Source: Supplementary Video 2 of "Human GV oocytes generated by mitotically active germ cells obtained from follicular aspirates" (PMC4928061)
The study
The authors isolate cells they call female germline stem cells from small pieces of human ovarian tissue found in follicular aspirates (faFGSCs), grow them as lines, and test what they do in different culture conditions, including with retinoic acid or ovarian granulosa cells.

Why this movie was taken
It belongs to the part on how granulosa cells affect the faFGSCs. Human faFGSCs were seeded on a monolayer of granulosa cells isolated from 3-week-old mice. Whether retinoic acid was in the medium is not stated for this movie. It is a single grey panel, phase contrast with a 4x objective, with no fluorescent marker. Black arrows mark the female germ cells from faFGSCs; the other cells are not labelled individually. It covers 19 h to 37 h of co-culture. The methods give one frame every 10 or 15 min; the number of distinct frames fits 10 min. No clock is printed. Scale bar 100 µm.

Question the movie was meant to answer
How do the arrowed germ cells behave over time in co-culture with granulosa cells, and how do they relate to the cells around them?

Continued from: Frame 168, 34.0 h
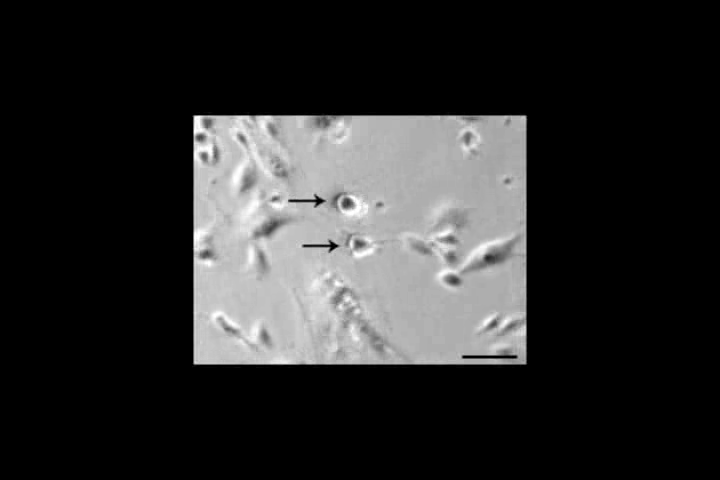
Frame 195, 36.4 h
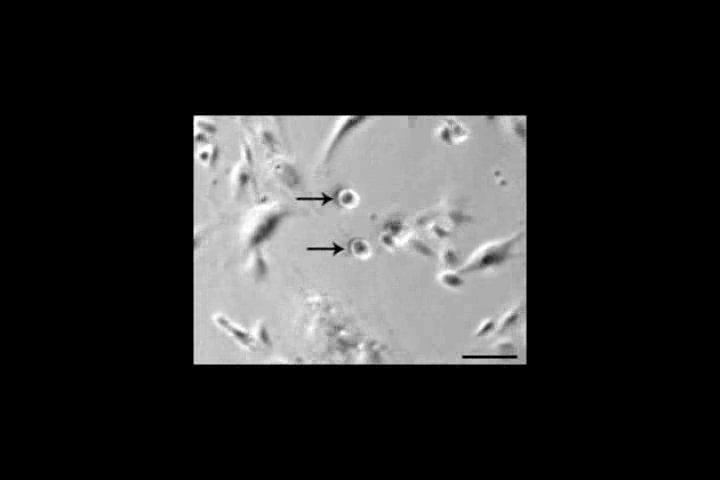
Both germ cells lose their last visible links and settle into separate, compact bodies roughly 35–40 µm across. The lower cell's bridge thins by 34.8 h, is a bare trace from 35.1 to 35.8 h and is gone by about 36.0 h, while its triangular body rounds, as expected if tension along the strand is released.

The upper cell also gains a possible contact, for the first time with an unlabelled cell. The broad left neighbour draws out a long, faint, tapered process that reaches or nearly reaches the germ cell's frayed margin at about 34.8–35.4 h, just as that margin swings round to the arrow side and then toward the former partner. Both withdraw by about 36.0 h, leaving a gap. The two edges may only have passed near each other, and no junction is resolved. The upper cell stops travelling meanwhile. Both germ cells keep a dark arrow-side crescent, perhaps a thin adhesive margin; they end slightly farther apart, and neither divides or visibly blebs.

An unlabelled dark-and-bright body or pair travels roughly 200 µm past the upper cell, reaches the right-hand neighbours by about 35.6 h and ends close to the lower cell without clear contact. Fast amoeboid crawling would fit, though drift of loosely attached cells is possible. The bridge was already fading, so this arrival did not start the loss, but the last trace disappears only afterwards. The granular cell becomes more diffuse, perhaps degenerating.

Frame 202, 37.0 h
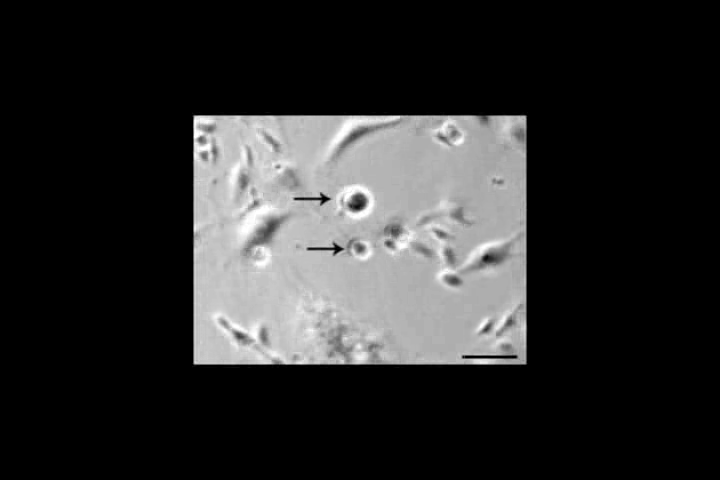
The upper germ cell abruptly breaks its quiet, compact state. Its halo dims at about 36.6 h, and by the next image, about 36.7 h, a large, dark, round body stands there, about 60 µm across with its halo versus about 40 µm before, its centre within roughly 15 µm of where the compact cell had lain. It then stays stable to 37.0 h. Ten minutes is far too fast for oocyte-like biosynthetic growth. The dimming just before and the small shift fit sudden detachment and rounding of the same cell, which would thicken the body; osmotic swelling could enlarge it, though swelling usually lowers phase density, and a floating cell may have settled on or beside it. The curved fringe left on the arrow side, where the dark crescent had been, could be a shed margin or the edge of the original cell under a newcomer.

A small unlabelled cell below the large left-hand cell turns into a bright, round body in the same step, so a shared disturbance is possible, but the lower germ cell hardly changes. The two germ cells end apart, neither visibly having divided nor become enclosed by granulosa-like cells; whether the upper one has matured cannot be judged from shape alone.

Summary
In the follicle, granulosa cells contact and support the oocyte; this sparse co-culture tests part of that partnership. Two arrowed human germ cells began attached and spread: one tapered, about 130 µm long, the other a thick oval (19.0 h). They contracted and came together by about 22 h, and the upper cell shifted about 40 µm along its partner. It then alternated between rounding (23.0–23.2, 24.6–26.7 h) and respreading (23.7–24.1, 27.6–28.0 h), probably through actomyosin tension and adhesion turnover, while the lower cell mostly stayed low and attached. After 28.1 h the upper cell contracted again and, apart from one long process near 29.3 h, mostly became compact; the lower rounded by 30.8 h. The lower cell sent a spike to a right-hand neighbour (29.4–30.1 h), kept a short point toward it, and was bridged to it again from about 32.5 h. The pair separated at about 31.6–32.0 h and the upper cell crawled until about 34 h. A left neighbour's thin process reached or nearly reached it at 34.8–35.4 h. By 36.4 h both germ cells were compact, separate and without visible links; the upper abruptly appeared larger at 36.7 h. Neither visibly divided.

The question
The movie answers partly. The germ cells are dynamic: they change from spread (19.0 h) through close apposition (23.4, 28.0 h) to separate, rounded bodies (32.0, 37.0 h), with short bouts of migration. Their longest association is with each other, roughly 22–31.5 h, though no junction is resolved. Contact with unlabelled, probably granulosa, cells is by thin processes: two strands on the lower cell (29.6–29.9 and about 32.5–35.8 h) and one possible contact on the upper. The authors' video legend describes germ cells building tentacle-like structures with surrounding granulosa cells. The first strand fits that, since it starts from the germ cell; the origin of the second is not visible, and the possible contact on the upper cell involves a process from the neighbour. All are temporary, and neither germ cell becomes enclosed. In the paper's feeder-free movie one arrowed cell also goes from spread to round, within about half an hour near 16 h, and no strand is seen on it afterwards. Rounding therefore does not require granulosa cells, while the strands may; one cell at earlier culture times is too little to decide. The final round, haloed upper cell could look oocyte-like, but shape cannot establish maturation.

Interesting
1. The upper germ cell repeatedly rounds without dividing, and before its 28.0 h respreading a process forms first (26.4–27.4 h). This could mean new adhesions permit spreading, with weak adhesion favouring rounding. The shape cycle is clear, the mechanism uncertain. Live actin, adhesion and cell-cycle reporters, plus mild myosin inhibition, would test it.

2. The lower germ cell twice gains and loses a thin strand to the same neighbour, and the first begins as a spike on the germ cell. In follicles the granulosa cells send the projections (PMC8202234), so this may be contact sampling or a mechanical tether rather than the same structure. I am fairly sure of the strands and of the first one's origin, unsure of their function. Differently labelled species, dye transfer and connexin staining would test coupling.

3. The upper body enlarges from about 40 to 60 µm, including halo, within about 10 minutes (36.6–36.7 h). Detachment, swelling or arrival of a floating cell is likelier than growth. The jump is clear; its cause, and even whether this is the same cell, is not. Faster three-dimensional imaging with a membrane label and human-specific germ-cell marker would decide.

